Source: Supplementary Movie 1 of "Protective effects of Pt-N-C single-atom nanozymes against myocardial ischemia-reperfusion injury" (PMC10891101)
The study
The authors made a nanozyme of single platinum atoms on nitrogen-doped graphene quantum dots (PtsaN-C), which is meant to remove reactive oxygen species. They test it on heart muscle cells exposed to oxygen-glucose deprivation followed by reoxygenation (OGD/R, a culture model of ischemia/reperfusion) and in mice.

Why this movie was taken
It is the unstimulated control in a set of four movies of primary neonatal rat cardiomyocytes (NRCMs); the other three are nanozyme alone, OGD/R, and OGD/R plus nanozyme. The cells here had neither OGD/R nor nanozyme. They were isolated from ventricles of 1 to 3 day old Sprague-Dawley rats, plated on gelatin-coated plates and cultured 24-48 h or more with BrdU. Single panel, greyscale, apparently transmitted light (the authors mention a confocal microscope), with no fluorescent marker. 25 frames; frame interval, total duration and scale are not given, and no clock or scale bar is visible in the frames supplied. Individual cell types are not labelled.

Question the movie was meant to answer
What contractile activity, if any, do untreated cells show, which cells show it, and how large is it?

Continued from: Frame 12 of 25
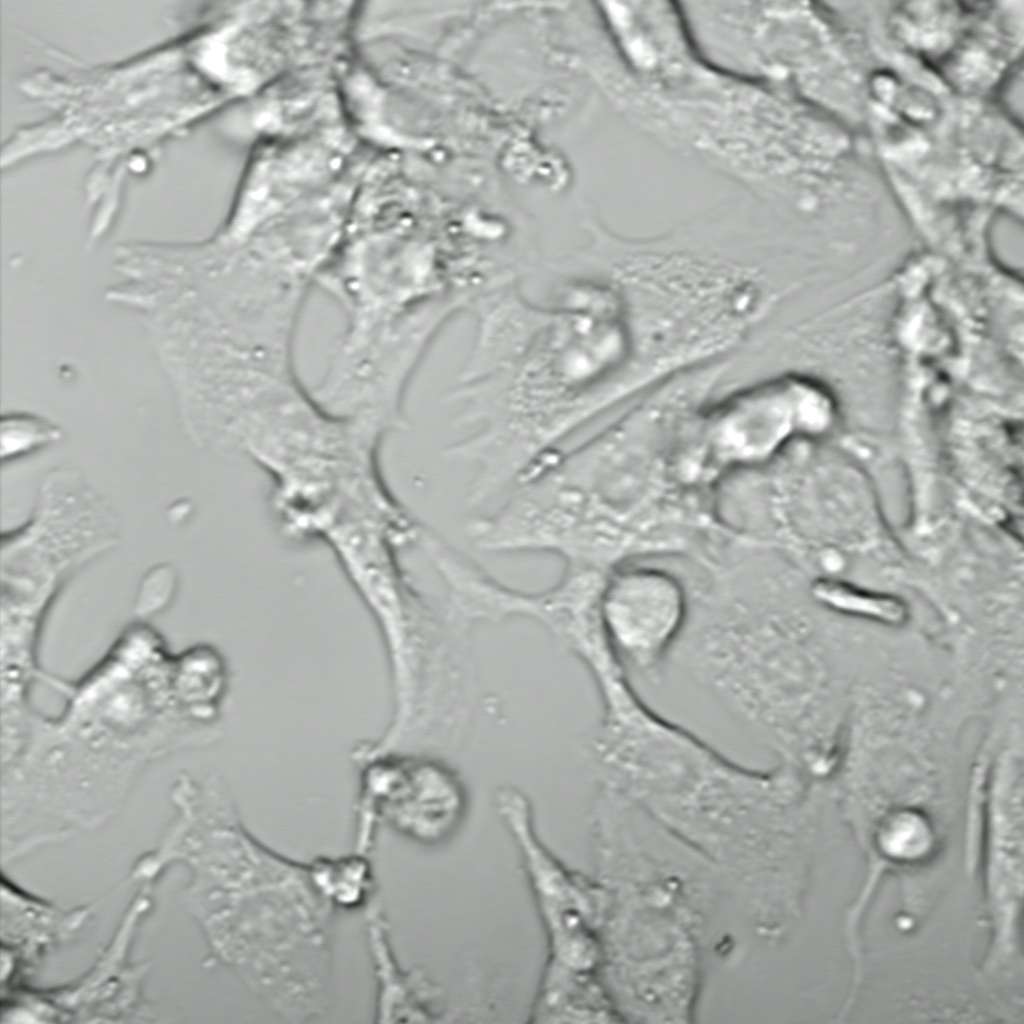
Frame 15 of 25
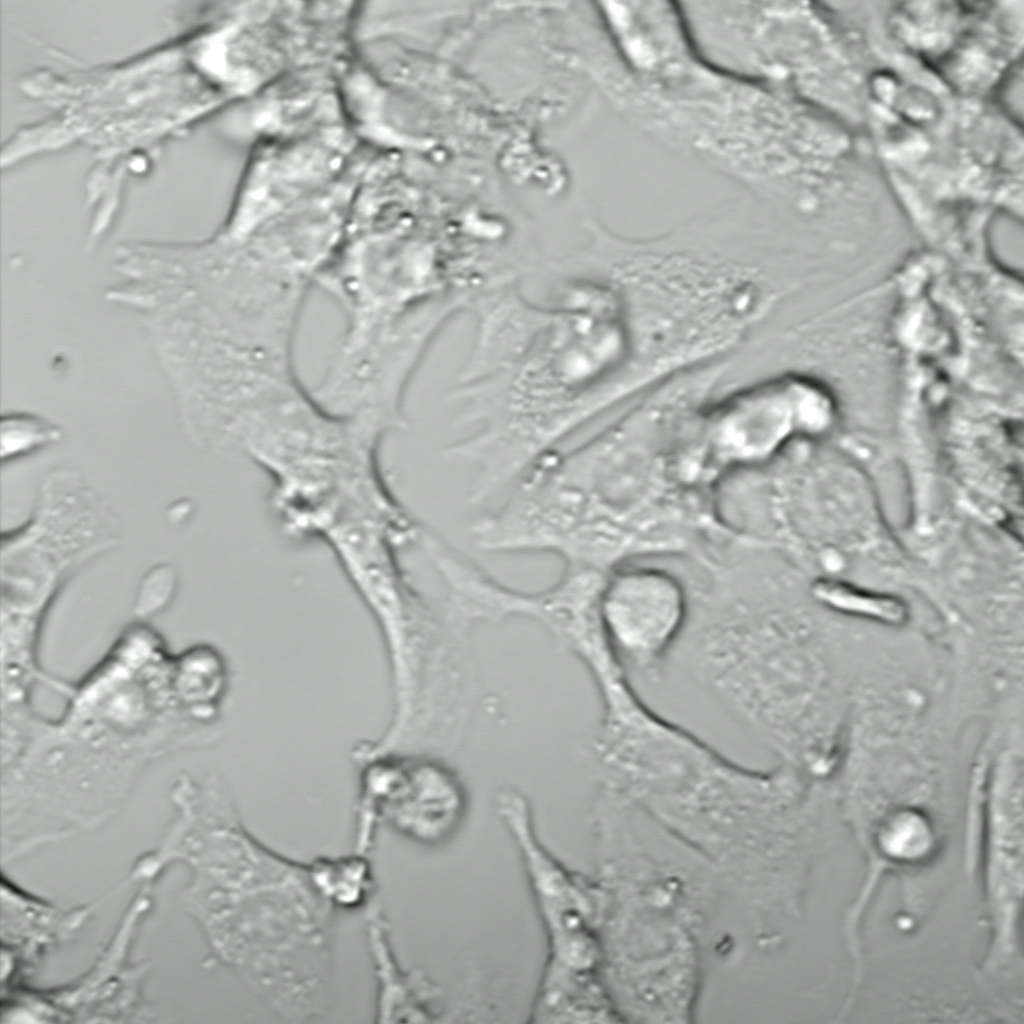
The dense strand along the right twitches by itself while the rest of the culture is quiet. At frame 13 its bright bodies move down and away from the open space, farther than they did in the shared beat at frame 11, and at frame 14 they are almost back. The upper cluster, upper-right granular cell and broad, flat granular cell do not move with it. A quick, reversed movement in the same direction as in the shared beat suggests local shortening by the strand's own myofibrils, perhaps after a spontaneous calcium release that did not spread.

No shared beat is visible through frame 15. The slight offsets left in the strand and the bridge after frame 11 keep shrinking, with no renewed offset of the kind each shared beat leaves behind. This makes a shared beat missed between frames unlikely.

The granules along the slanting edge of the cell above the bridge rearrange while its tip and interior hold still, so they probably move independently of myofibrils. The paired bodies beside the upper cluster also change orientation without their neighbours, which fits loosely attached material jostled by the medium.

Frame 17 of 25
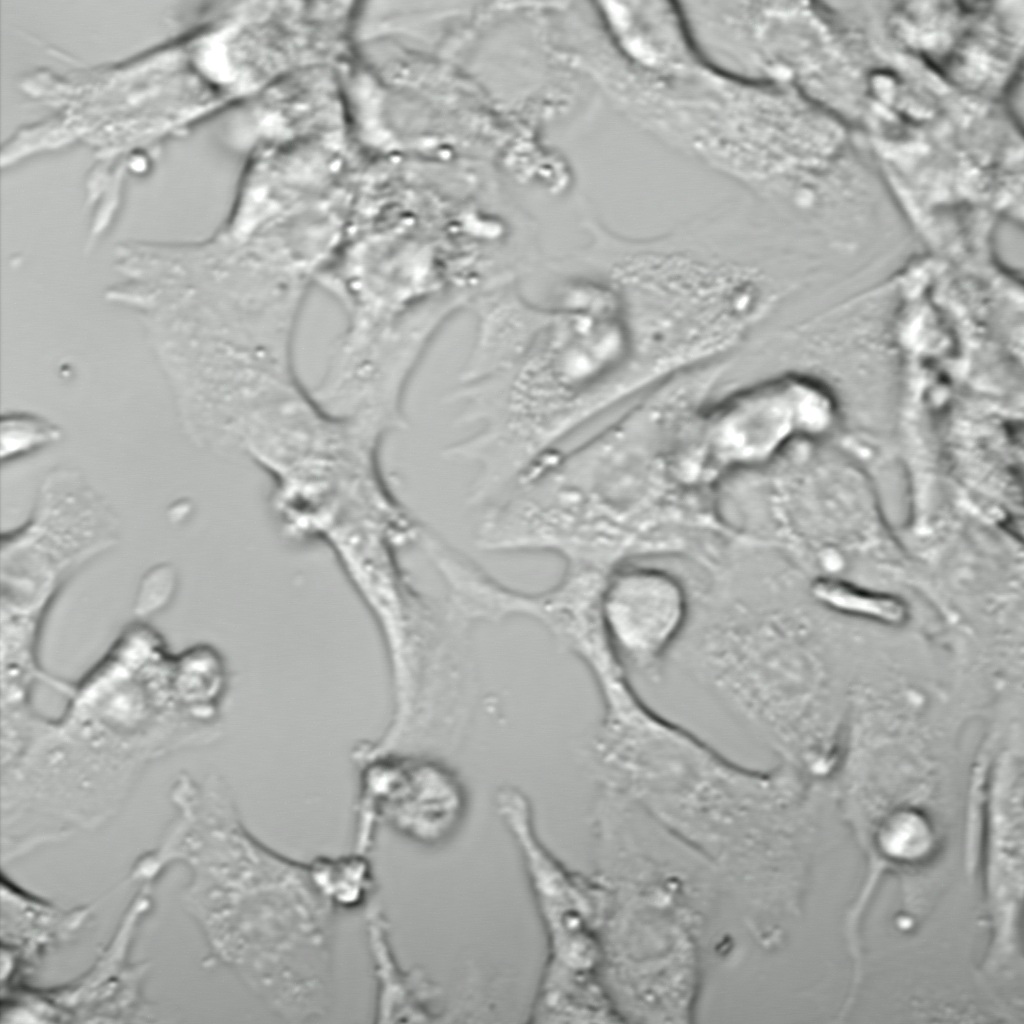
The culture makes its third shared beat at frame 17, after a local twitch in one cell. At frame 16 only the branching cell acts: the granules at the top of its arm, the clump and the smaller clump on its inner side are drawn down the arm, while other cells stay still. By frame 17 that part has largely returned.

At frame 17 the upper cluster, the upper-right granular cell and the dense strand on the right start moving together near the top of the field, almost exactly as at frame 11. The cluster's edge granule moves outward by about half its width, and the upper-right cell's outer end and the body at its lower edge draw inward. Repetition in direction and size suggests the same cells recruited by a fresh depolarization and calcium release.

The broad, flat granular cell's bridge again shows a slight shift in its contraction direction, as expected if it beat too but was recorded late in relaxation. The interval since the second beat is about six frames, compared with seven and a half before it, so rhythm is recurrent but not strictly regular.

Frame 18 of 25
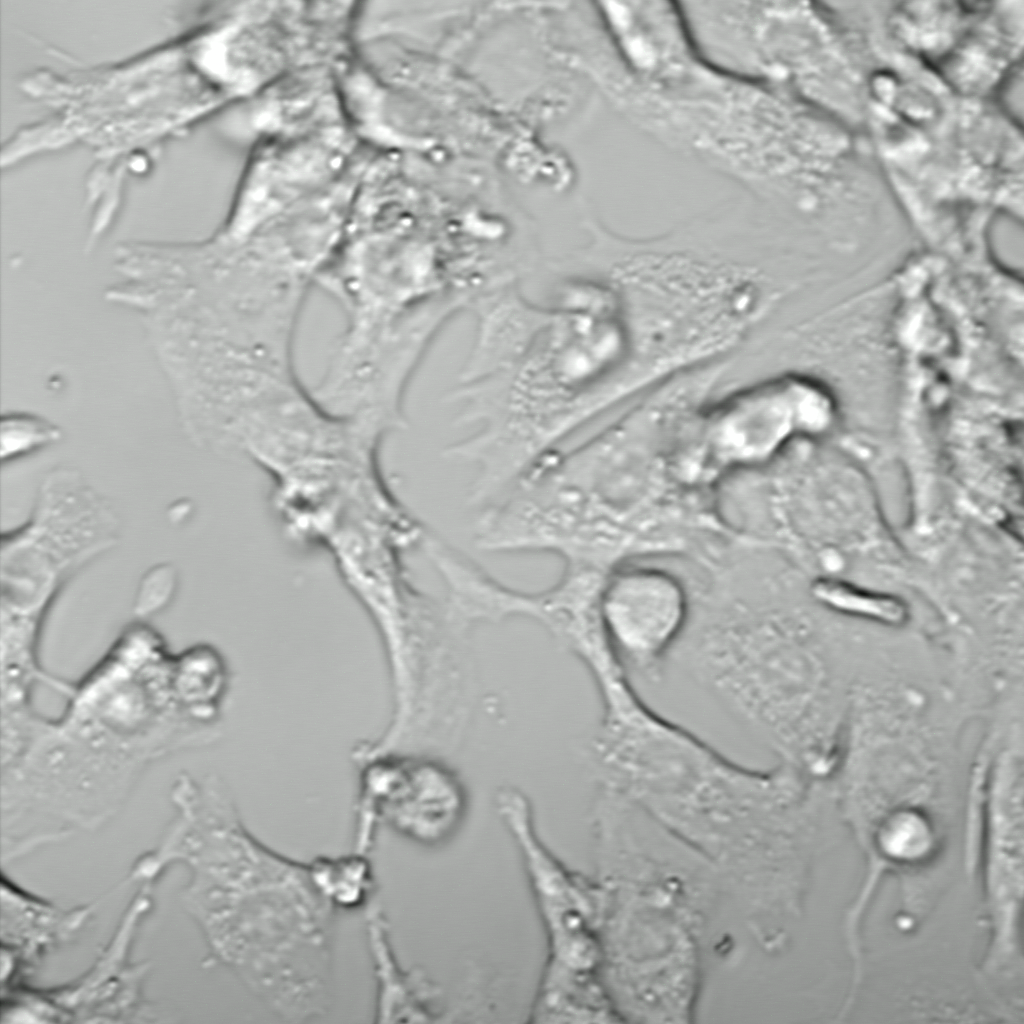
The upper cluster and upper-right granular cell relax, completing the third shared beat. The cluster's edge granule moves back inward by about half its width, the one to its left rises, and the upper-right cell's outer end extends while the body at its lower edge drops back. As after frame 11, most of the contraction is gone within one frame step, probably because calcium is cleared and stretched attachments recoil, and the right-hand strand keeps a small offset that fits the slow tail of relaxation.

The branching cell twitches again on its own. The granules in its arm are pulled down, the inner-side clump shifts and the arm's outer border buckles, the same shape it took at frame 5. This comes after its brief movement at frame 16, so one cell can fire locally both shortly before and after a shared beat.

The granules in the middle of the upper cluster moved much less than its upper edge during the beat. They may be better anchored or less contractile, but they were also recorded slightly later, so their small movement does not locate the source of force.

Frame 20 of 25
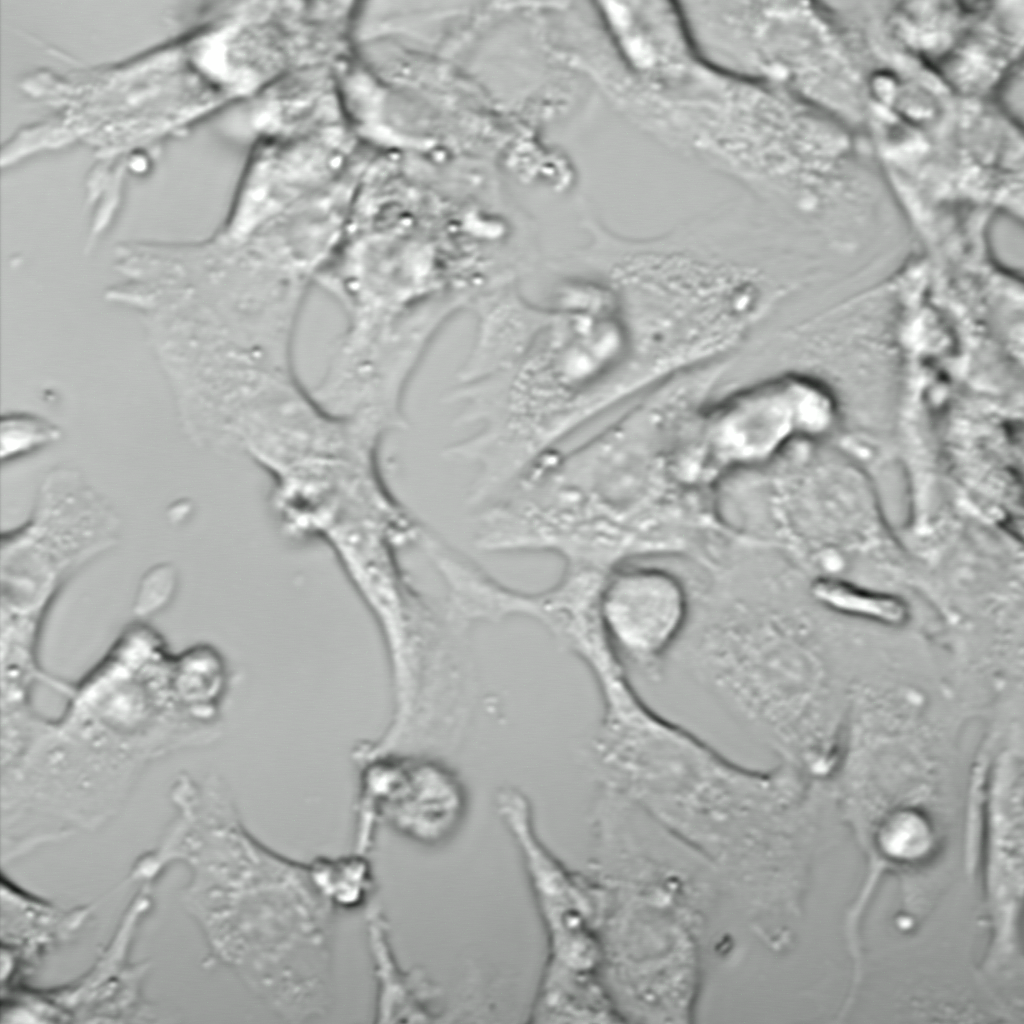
The branching cell relaxes from its local twitch, and then the dense strand along the right makes one of its own. In the step to frame 19 the outer border of the branching cell's upper arm, buckled at frame 18, becomes smooth and straight again, granules below the clump slide back toward it, and the shape holds at frame 20. The lower arm and the bridge toward the broad cell hardly move. Probably the arm's myofibrils have let go and adhesion tension pulls it taut. This makes another complete twitch confined to this cell, after frames 5 and 16.

At frame 20 the bright bodies in the upper part of the right-hand strand move down and away from the open space, in the direction they took at frames 11, 13 and 17. The upper cluster, upper-right granular cell and broad, flat granular cell stay relaxed, so this is not a shared beat. It is probably local shortening, like the strand's twitch at frame 13, and its return remains to be seen.

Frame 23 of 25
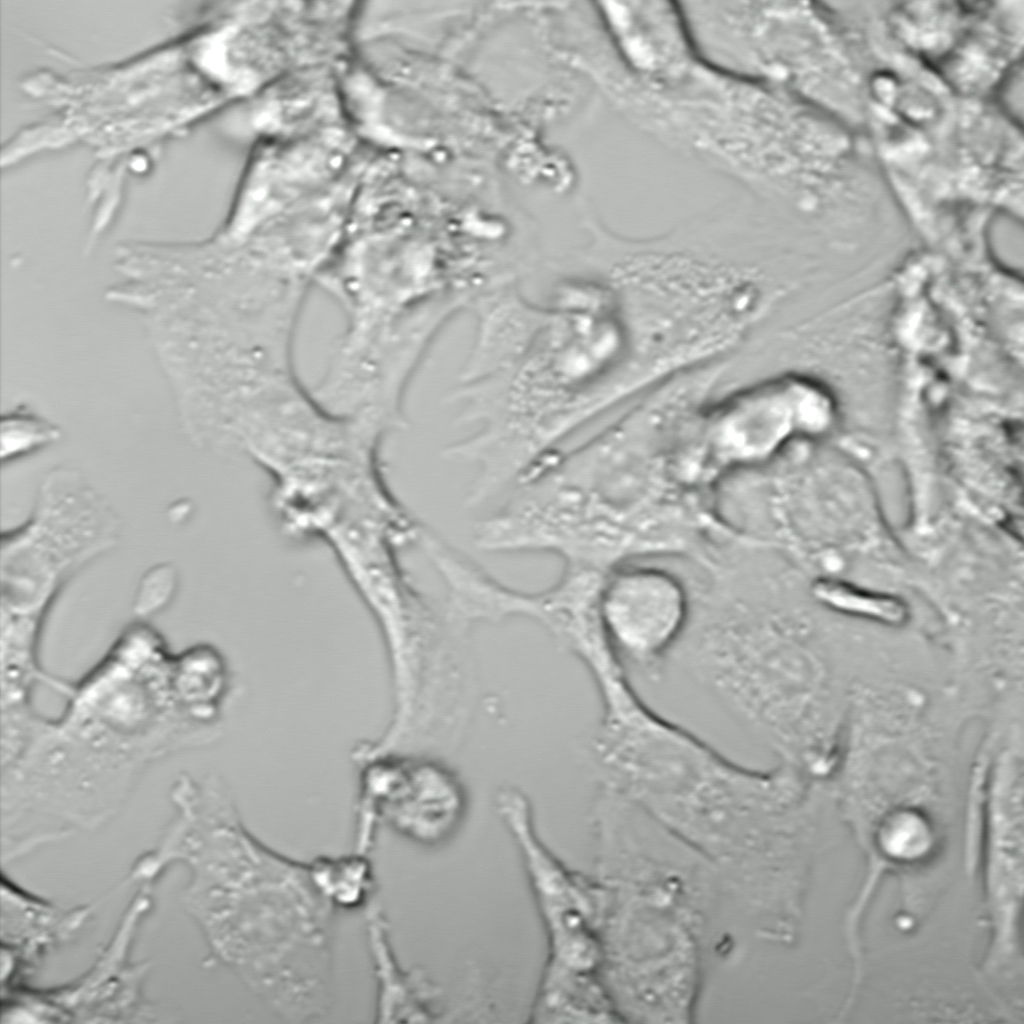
Local twitches continue between shared beats. In the step to frame 21 the bright bodies of the right-hand strand move back toward the open space and stay there: this is relaxation from the strand's twitch at frame 20, not slow remodelling.

At frame 22 the bridge beside the rounded body shifts in the direction it took at frame 3, about a quarter as far, and at frame 23 it is back. The broad, flat granular cell's nuclear region and the rod-shaped body hardly move, so this is probably a weak twitch in the bridge's own granular cytoplasm. It supports the idea that the bridge is contractile and not just a tether pulled by the broad cell.

The last two shared beats were six frames apart, so a strictly regular rhythm would bring another at frame 23. The upper cluster's edge granule and the upper-right cell's outer end stay relaxed. No fresh offset appears in them of the kind seen after earlier shared beats, so the beat is probably late rather than missed.

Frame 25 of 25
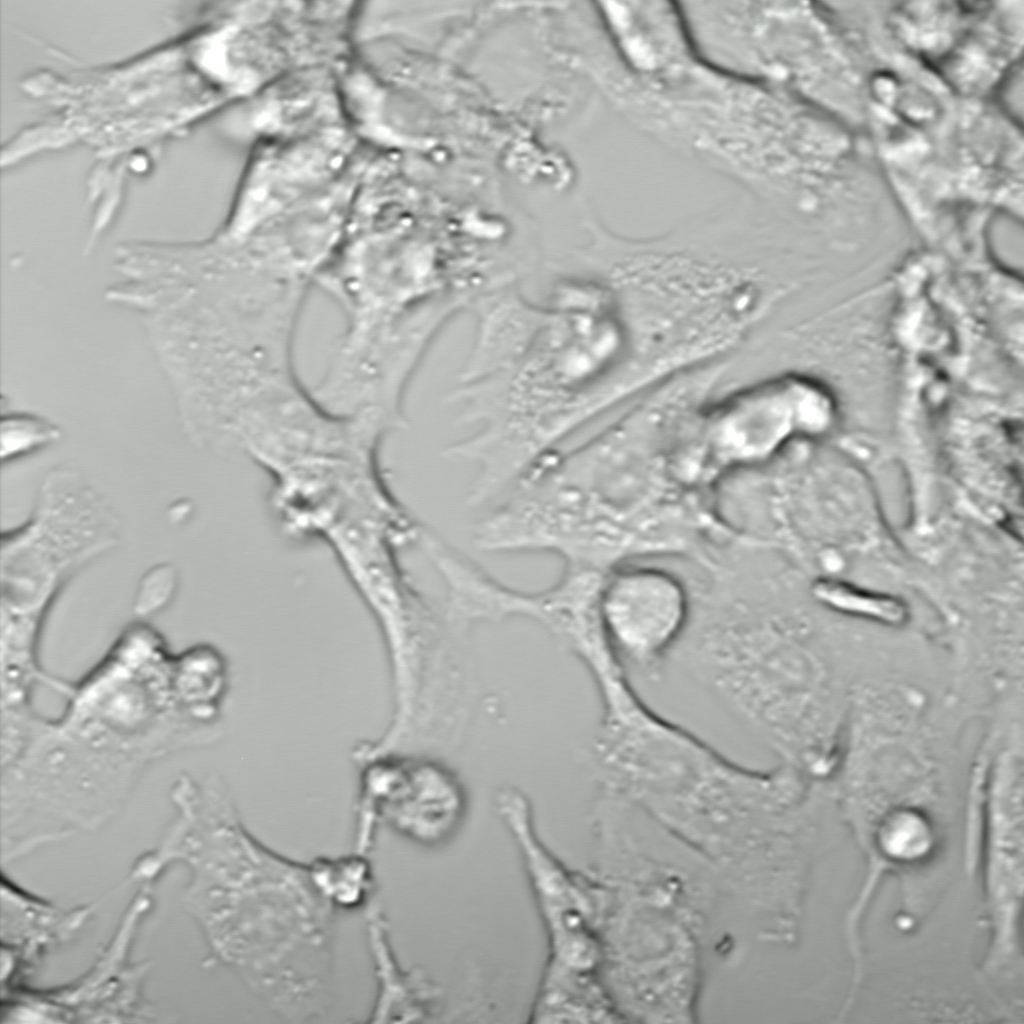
A fourth shared beat begins just as the movie ends. Frame 24 is quiet. At the bottom of frame 25, the last part to be recorded, three cells separated by open medium move abruptly from the same level: the cell at the lower left, the narrow process below the blebbed cluster and the lower spindle-shaped cell with its neighbour. The upper cluster, upper-right cell and broad cell still look relaxed, as expected if they were recorded before it started. Its peak and relaxation are not captured.

Across the movie, untreated cells beat spontaneously and largely together, starting in frames 3, 11, 17 and 25, about 7.5, 6 and 9 frame intervals apart. Between these beats, parts of the branching cell, right-hand strand, spindle-shaped cell and bridge twitch alone. Probably most touching muscle cells share an impulse, while spontaneous calcium release drives some local twitches, though neither was recorded. Excursions are small and several flat areas barely move, perhaps because they are non-muscle, immature or firmly attached. Without a frame interval, no rate per minute can be given.

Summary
This sparse culture of neonatal ventricular cells holds tension through adhesions and tapering bridges, and much of it beats spontaneously. Probably a shared depolarization raises calcium, myofibrils shorten, and the cells recoil once calcium is removed. Calcium and voltage were not recorded.

Shared beats start in frames 3, 11, 17 and 25. Each appears along a straight line across cells with no visible contact, because the image is evidently built line by line and the beat starts part-way through. The first is caught best in the broad, flat granular cell, its bridge, the branching cell and a left-border cell. The second and third are caught in the upper cluster, the upper-right granular cell and the right-hand strand, and the fourth only at the bottom edge. Cells recorded outside the peak still show a faint copy of their contraction: the upper cells at frame 4, and the broad and left-border cells at frames 11 and 17. They therefore probably beat together, and apparent stillness in one region does not show separate pacing.

Between shared beats, brief twitches stay local: the branching cell at frames 5, 16 and 18, the spindle-shaped cell around frames 4 and 7, the right-hand strand at frames 13 and 20, and the bridge at frame 22.

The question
Mostly answered. Untreated cells contract spontaneously and in a coordinated way, with about 7.5, 6 and 9 frame intervals between beats, so recurrence is clear but somewhat irregular. In other work, neonatal monolayers also beat in synchrony, and beat intervals vary more in poorly coupled networks [PMC5943481]. The participants include the broad cell and its bridge, the branching cell, the upper cluster, the upper-right cell, the right-hand strand and cells at the left and lower borders. Cell identity is not labelled.

Excursions are small: the bridge moves by about one-eighth of the neighbouring rounded body's width, and the cluster's granule by about half its own width. These are displacements of markers at whatever phase the scan caught, and not true cell shortening or guaranteed peaks. Most of each twitch fits within a fraction of a frame, followed by a small offset that fades over several frames. Rate per minute and contraction speed cannot be given without the frame interval. No comparison with OGD/R or nozzle-free nanozyme effects is possible from this movie alone.

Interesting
1. Separate cells start each shared beat together. This could be electrical coupling through thin processes or through cells outside the field. Confidence is moderate to high for shared timing and low for the route. Fast full-field calcium imaging with a gap-junction blocker, then myosin inhibition, could separate impulse from pull.

2. The branching cell and right-hand strand twitch alone in much the same direction as during shared beats. Calcium release in heart cells can be spontaneous as well as driven by action potentials [PMC6062622], so local release that fails to spread is a good candidate. Confidence is high for the movement and low for the cause. Calcium imaging with ryanodine-receptor inhibition would test it, and such local twitches matter when contraction is scored in an injury study.

3. The lobed, refractile body on the granular cell above the bridge reshapes gradually from the first frame to the last. It could be a blebbing, dying cell or a loosely attached live one. The change is clear, its meaning uncertain. Annexin V with a membrane-impermeant dye would help, and baseline death matters for an injury study.

